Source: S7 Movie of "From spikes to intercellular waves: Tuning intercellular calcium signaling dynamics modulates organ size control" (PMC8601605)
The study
The authors combine a computational model with live imaging of the Drosophila wing imaginal disc, the larval tissue that forms the adult wing, to ask how calcium signalling in single cells is coordinated across an organ and how it relates to organ growth. The region of interest is the disc pouch.

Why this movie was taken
It is one of a set of example movies documenting calcium activity in discs in vivo (inside the larva) and ex vivo (in culture); this one is in vivo. Genotype nub-Gal4>UAS-GCaMP6f: the calcium sensor GCaMP6f is driven by nubbin-Gal4, which is expressed in the wing disc pouch. Single greyscale panel; brighter means higher cytosolic calcium. No other treatment is stated. The printed clock runs from 00:00 to 20:00 min over 81 frames, so about 15 s per frame. Scale bar 100 µm. The frames carry no structure labels, and the paper gives no larval age or imaging details specific to this movie.

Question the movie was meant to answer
Does calcium change in the disc pouch inside the larva over this period, and if so, where, when and over what spatial extent?

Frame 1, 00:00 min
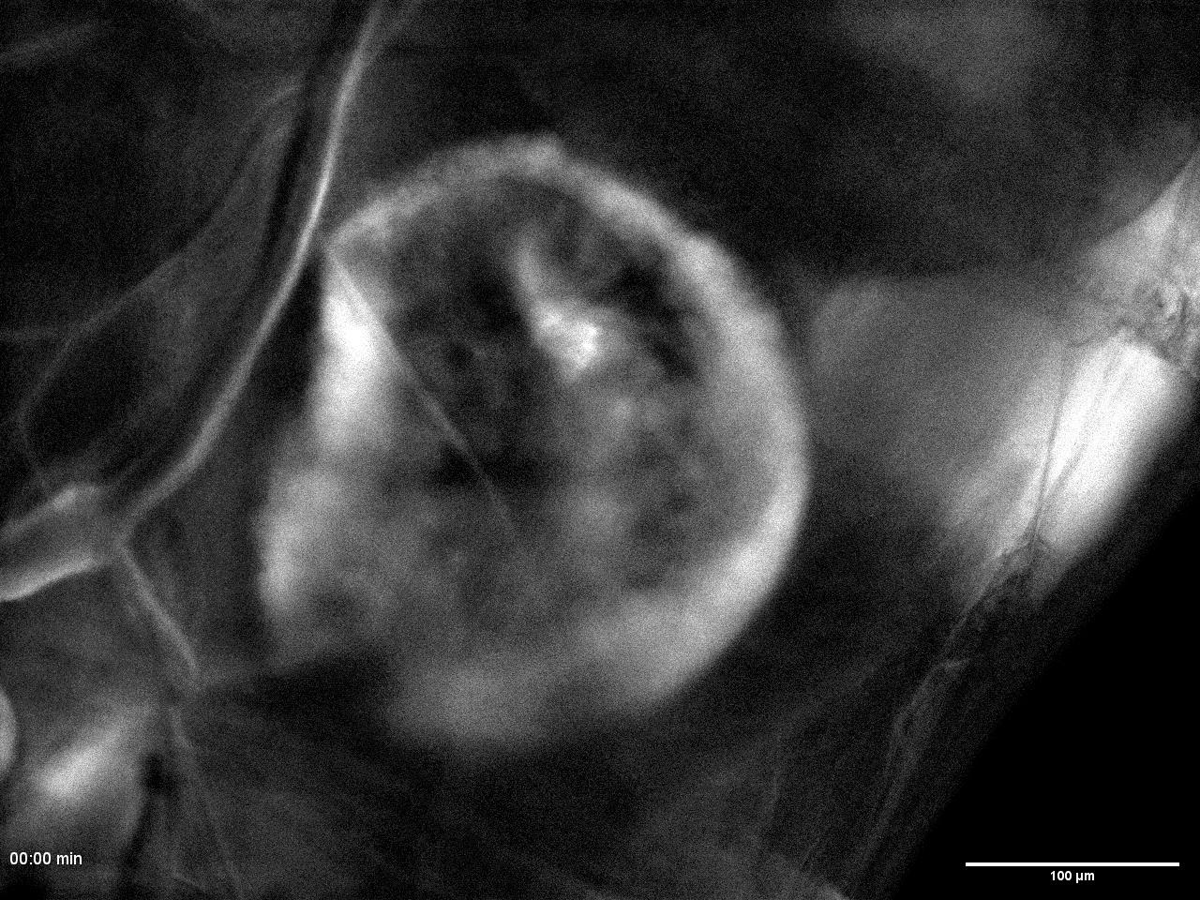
The wing disc pouch is a folded epithelial sheet of tightly packed, growing cells that will become the wing blade. Here it sits inside the living larva, beside branching tubes that are probably tracheae; the fine line crossing it is probably a thin tracheal branch. nub-Gal4 drives GCaMP6f in the pouch, so its brightness tracks cytosolic calcium. In other work on this tissue, phospholipase C makes IP3, which opens IP3 receptors on the ER and releases calcium. Gap junctions let the signal pass to neighbours, and SERCA pumps calcium back into the ER. The movie asks whether such activity occurs in the intact animal, and whether it stays in single cells, spreads locally or sweeps the organ.

At the start, calcium looks uneven across the roughly 250 µm pouch. A patch about 35 µm across, with a short extension, stands out against a dim interior. Pouch cells are only a few micrometres wide, so it probably spans many neighbouring cells caught in a shared calcium rise. One frame cannot tell a transient from steadily high calcium or sensor level. The bright rim and flank need not mean high calcium, since tissue curving or folding at the edge stacks more sensor in the light path.

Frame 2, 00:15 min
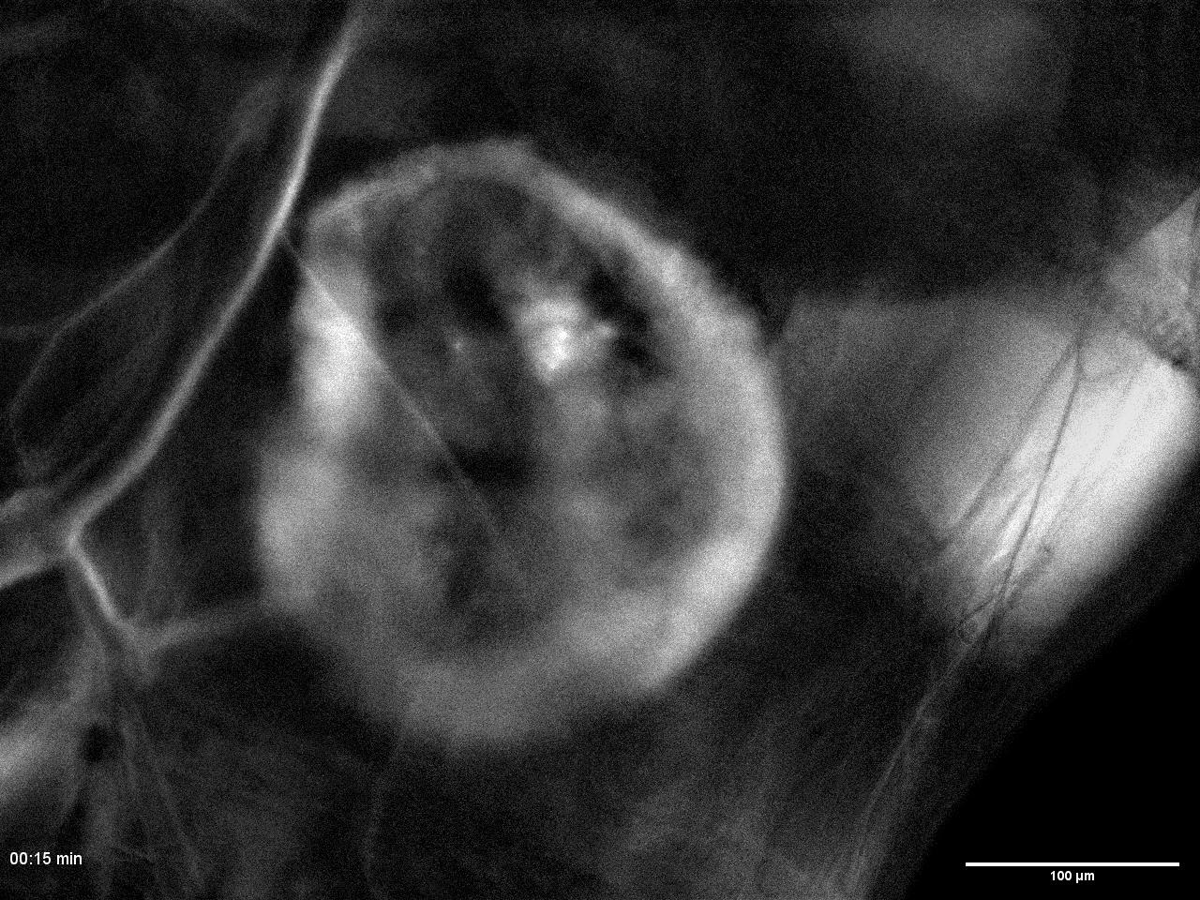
The larva has moved its organs more than the pouch has visibly changed its calcium. The large tracheal tube, the disc and the bright tissue beside it have shifted by different amounts, roughly 10 to 20 µm, as expected if body-wall or gut movements push on loosely suspended organs. The change beside the disc is therefore mostly displacement and refocusing, and is not evidence of pouch signalling. The fine line crossing the pouch now visibly meets the large tube, supporting its reading as a tracheal branch.

Within the pouch, the high-GCaMP6f patch has moved with the tissue, so it belongs to the pouch cells. Its extension toward the rim has faded, while small bright points lie on its opposite flank. Calcium may be falling in some cells and rising in neighbours, but a slight focus shift could do the same. Persistence for 15 s fits a slow IP3-driven transient or steadily high calcium. No wave has crossed the organ.

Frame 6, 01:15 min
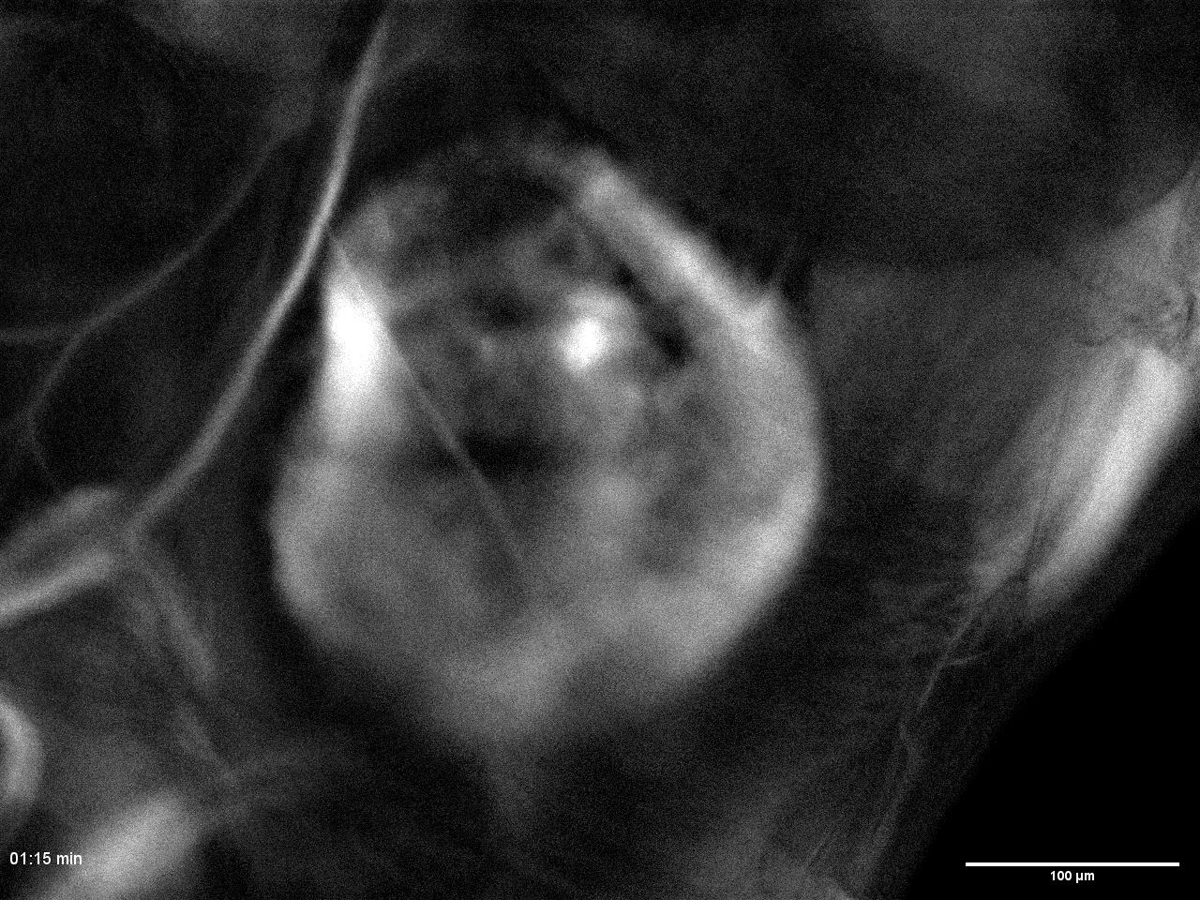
The pouch cells in the high-GCaMP6f patch are not simply holding steady. Those on its rim-facing side brighten by 00:30 into a second lobe about 15 µm from the core, stay bright until 01:00 and begin to dim by 01:15. The core stays high throughout, near display saturation. The patch is nudged with the disc, but its core and the nearby bright point keep their places, so displacement alone does not easily explain the lobe. A local calcium rise lasting about a minute in neighbours of a persistently bright core is the likelier reading, although a small focus change could contribute. The core itself still fits sustained release, repeated release or locally stacked sensor.

By 01:15 the flank beside the tracheal branch is much brighter. Disc outline, tracheae and neighbouring tissue shifted or refocused in the same 15 s, so the pouch probably tilted or was squeezed, layering more sensor in the light path there. A calcium rise in flank cells, perhaps triggered by the deformation, remains possible; its persistence once the tissue settles would not alone decide.

The streaked tissue by the body wall creased at 01:00 and then moved, probably body-wall muscle contracting. No wave crosses the pouch.

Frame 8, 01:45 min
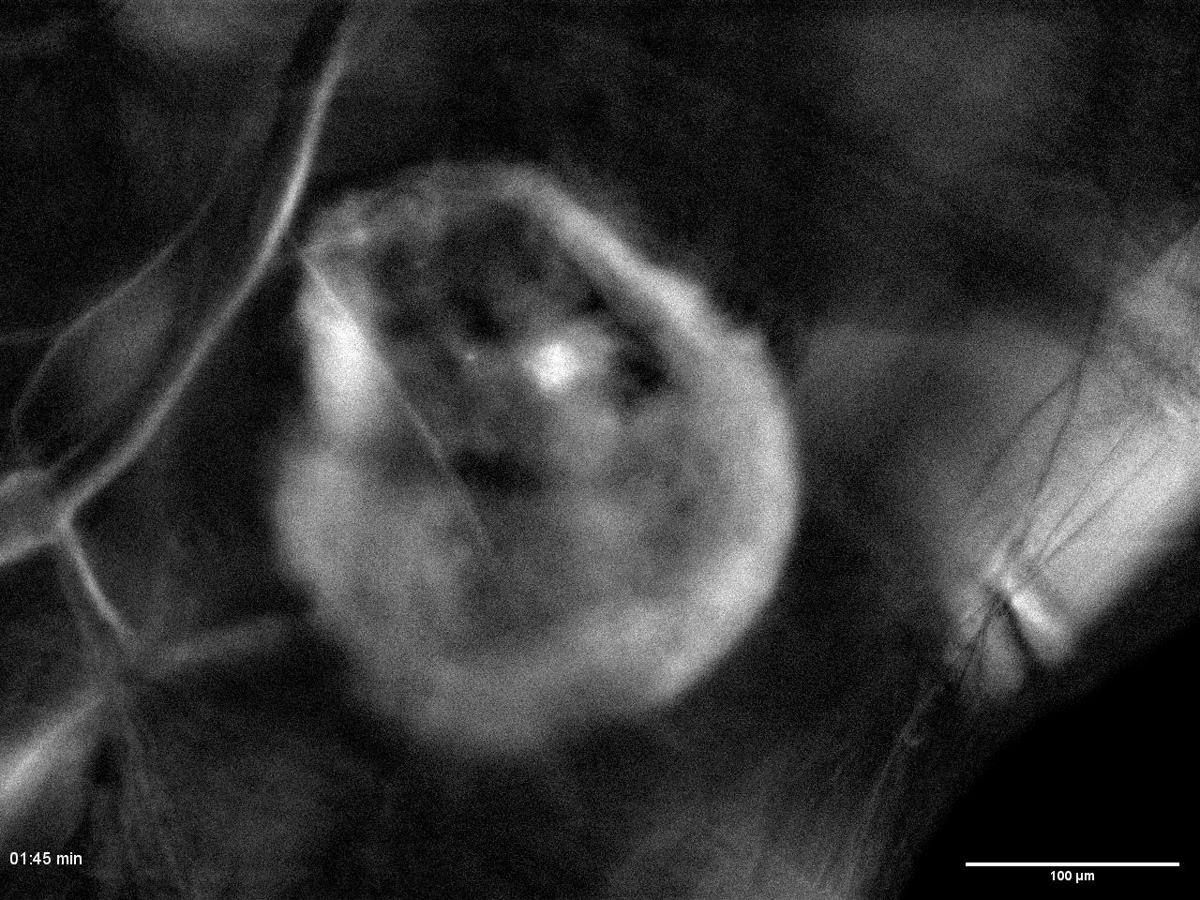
The larva is still moving, and the pouch's patch of high calcium has shrunk to its core. The rim-facing lobe drops sharply by 01:30 and stays low at 01:45, while the core remains bright and keeps its place relative to the tracheal branch and the dark gaps between folds. A small bright point on its branch-facing side stays as sharp as before the movement, so a general loss of focus does not easily explain the lobe. Its cells have probably cleared calcium after a response of about a minute. The core cells, bright for 105 s, may be releasing calcium continuously or repeatedly, or may hold a fixed local excess of sensor.

The flank beside the branch lost much of its extra brightness by 01:30, as the disc rounded up and its rim and the nearby tracheae sharpened, then changed little by 01:45. That coupling to shape and focus favours tissue stacking, though a brief calcium rise that partly decayed would look similar.

The body-wall tissue spread by 01:30, then puckered where its fine lines converge by 01:45, probably as muscle shortening buckled the wall. Its brightness cannot be read as muscle calcium, since nub-Gal4 is used here to mark the pouch. No wave crosses the pouch.

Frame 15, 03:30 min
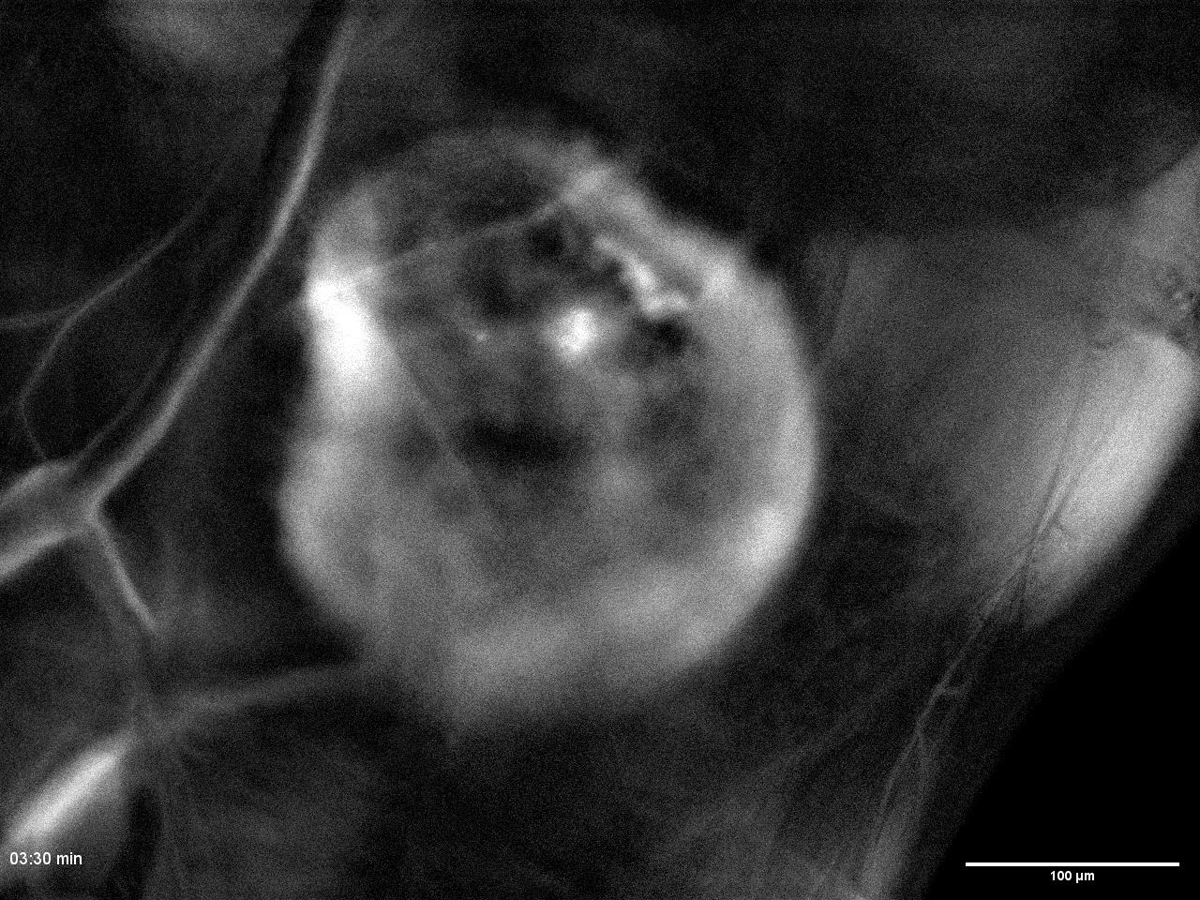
A small group of pouch cells beside the dark folds, near the rim facing the body wall, has probably begun a new calcium rise. GCaMP6f brightens there as faint specks by 03:00, strengthens by 03:15 and forms a jagged chain about 50 µm long and only a few cells wide by 03:30. At 02:00 the disc lay in nearly the same position as at 03:00 without these specks, so movement alone does not easily explain the onset. IP3-driven release passing between coupled neighbours would fit this slow, patchy recruitment. The final jump is less certain, because the pouch tilted or refocused by 03:30, sharpening a second fine branch that had already been faintly visible and brightening the opposite flank again.

The core of the original patch remains bright after 210 s, behaving independently of the new cells. The body wall smoothed by 02:00, puckered again by 02:30 and smoothed by 03:00, consistent with repeated muscle contraction. In other work, slow waves in this tissue sometimes followed strong larval movements (PMC4980486), so these contractions could have helped trigger the rise, but timing alone does not show it. Any calcium response is still local, with no pouch-wide wave.

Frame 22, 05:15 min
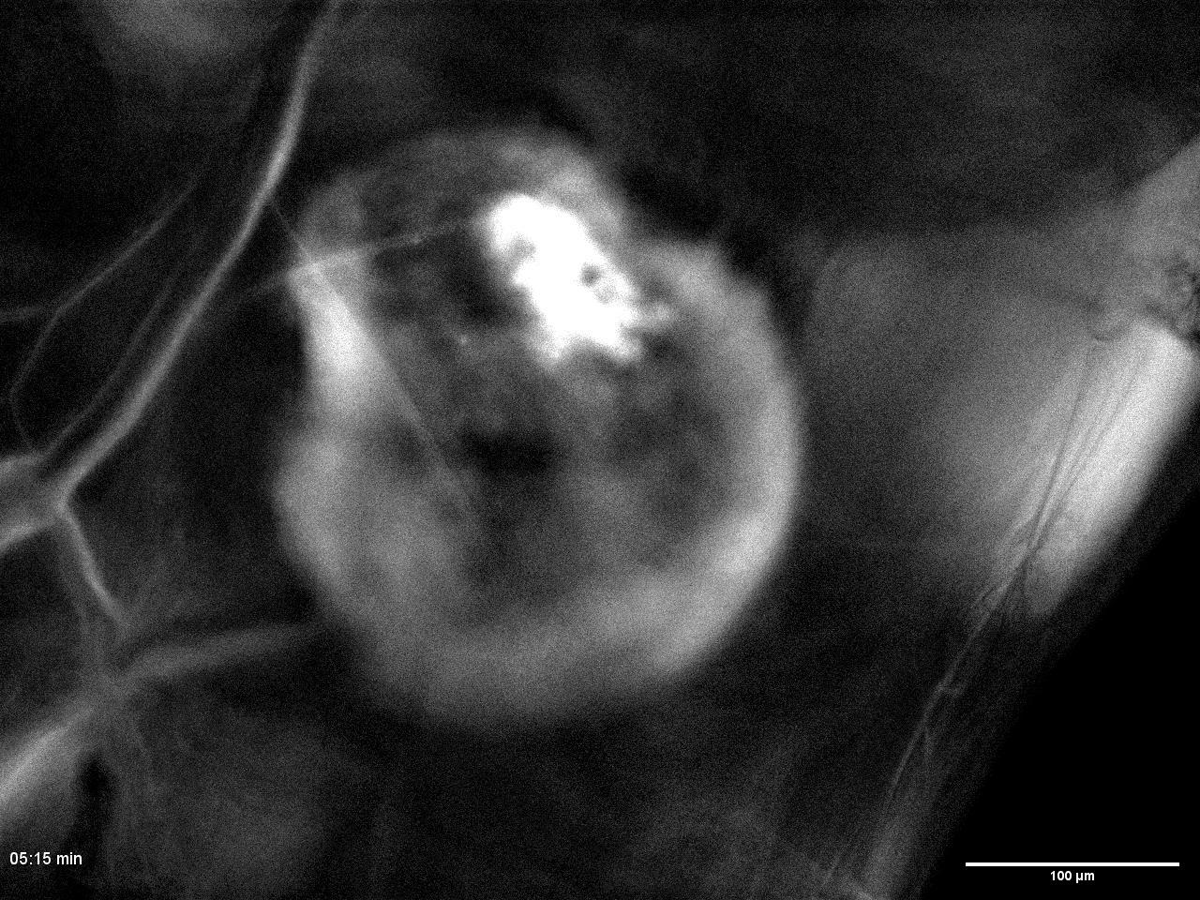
The pouch cells are now spreading a calcium signal through a connected territory. GCaMP6f brightens along the jagged chain by 04:00, fills the gap to the original patch by 04:30, then advances more slowly toward the fine tracheal branch, covering about 100 by 45 µm by 05:15. Disc shape and position change too little to explain this growth, so the onset at 03:30 was real signalling rather than tilt. The edge moves at very roughly 0.5 µm/s, cell by cell, which fits IP3 passing through gap junctions and reopening ER stores. Cells recruited early have not dimmed, so release is outpacing SERCA clearance, although the display is saturated.

Spread is lopsided: the end nearest the body wall barely advances, and small dark islands remain, probably unresponsive cells or fold gaps. The original patch, dimmer and grainier by 04:00, has been absorbed, so it no longer looks independent. The rest of the pouch shows no matching rise; this is a regional wave so far.

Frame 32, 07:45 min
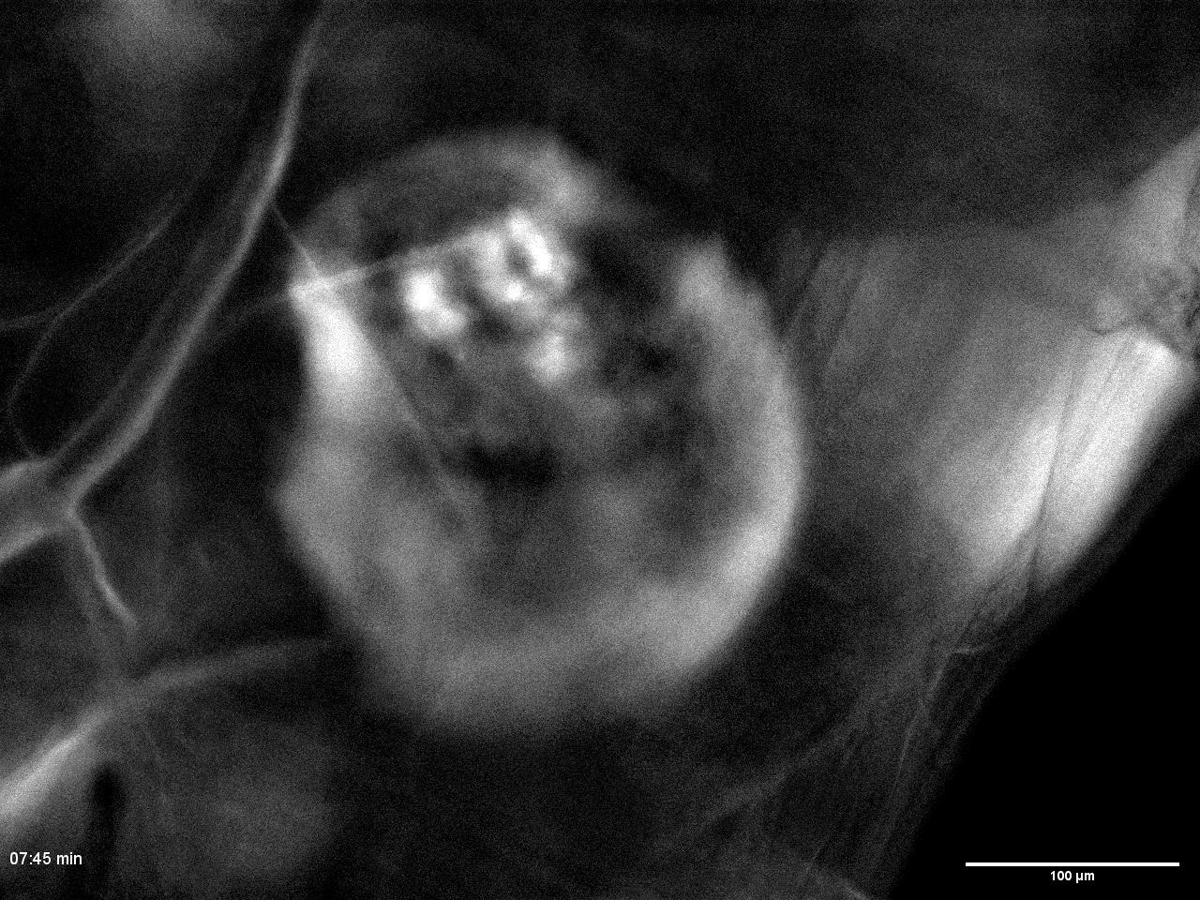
The pouch cells are now shutting down the regional wave, roughly in the order they joined it, while a new group switches on ahead. Calcium stays high across most of the territory until 06:00. By 06:30 the cells nearest the body-wall rim, among the earliest recruited, have dimmed, giving a response of about three minutes there. Dark holes then widen inside the territory, and by 07:45 it has broken into weaker clusters. SERCA uptake now probably outpaces release, as IP3 falls or IP3 receptors inactivate. Disc shape at 07:45 closely matches 05:15, so refocusing does not easily explain this.

On the tracheal-branch side of a dark gap about 13 µm wide, a faint spot appears by 06:30 and is clear by 06:45. Cells close to the gap light first; those further toward the branch follow, forming a group about 33 µm long by 07:15, still bright at 07:45. This order and timing suggest the wave crossed through cells hidden in a fold, though separate initiation is possible. The activity is shifting toward the branch, not sweeping the pouch; the opposite half shows no matching rise.

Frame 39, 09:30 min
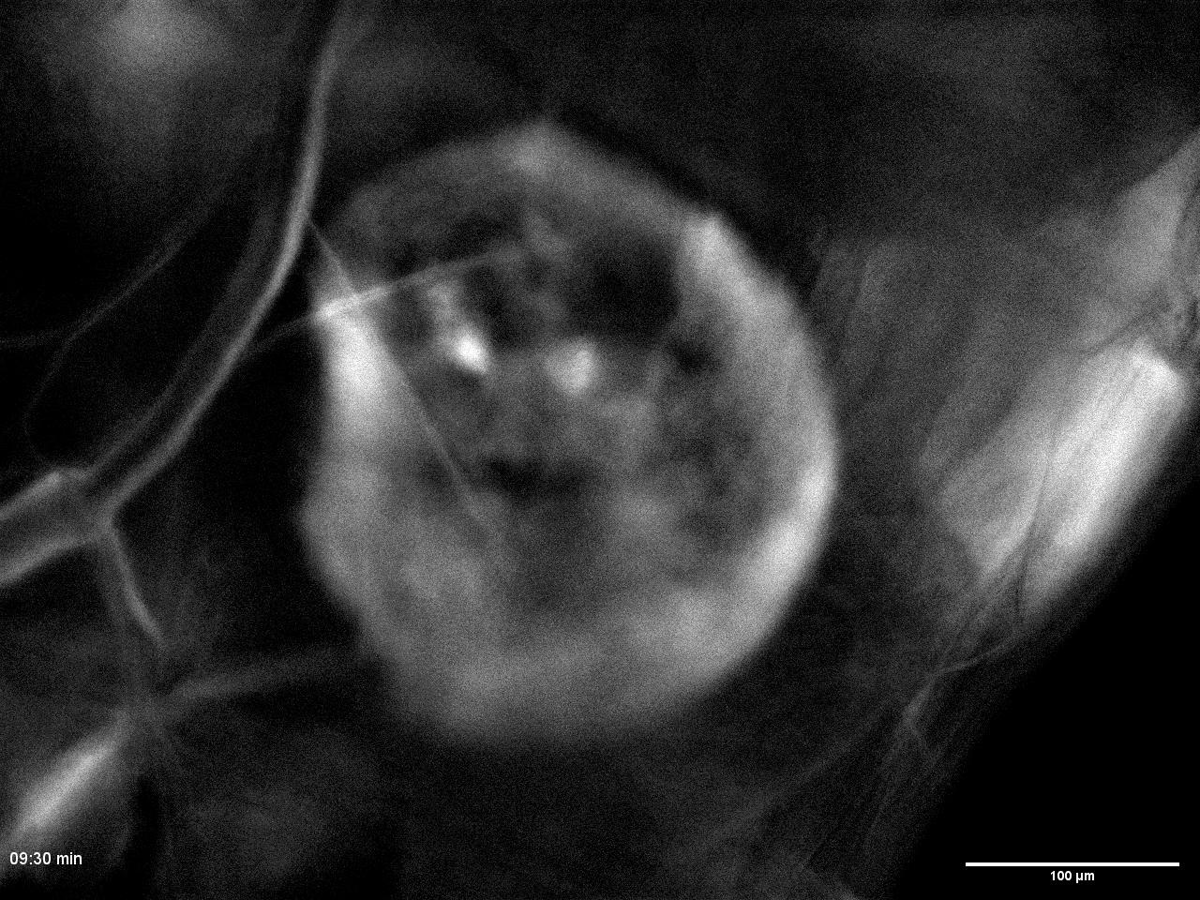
The pouch cells have nearly ended the regional response, with calcium now high in only two small groups about 50 µm apart. The ring of cells at the former centre fades between 08:00 and 08:30. The disc keeps tilting, opening and closing the dark gap beside the ring, but at 08:15 its geometry again resembles 07:45 and the ring is already dimmer. Calcium is therefore probably falling as SERCA uptake exceeds release.

Recovery is uneven. The deeper group, toward the pouch interior, dims only partly, so its cells may keep releasing longer or clear calcium more slowly. In the group near the tracheal branch, the upper cells dim by 09:15, roughly two minutes after switching on, while those about 25 µm further into the pouch brighten through 09:30. That probably marks a last short relay between neighbours, though refocusing may add to it. Cells that have recovered have not fired again, and the opposite half shows no clear rise: the wave is dying out locally.

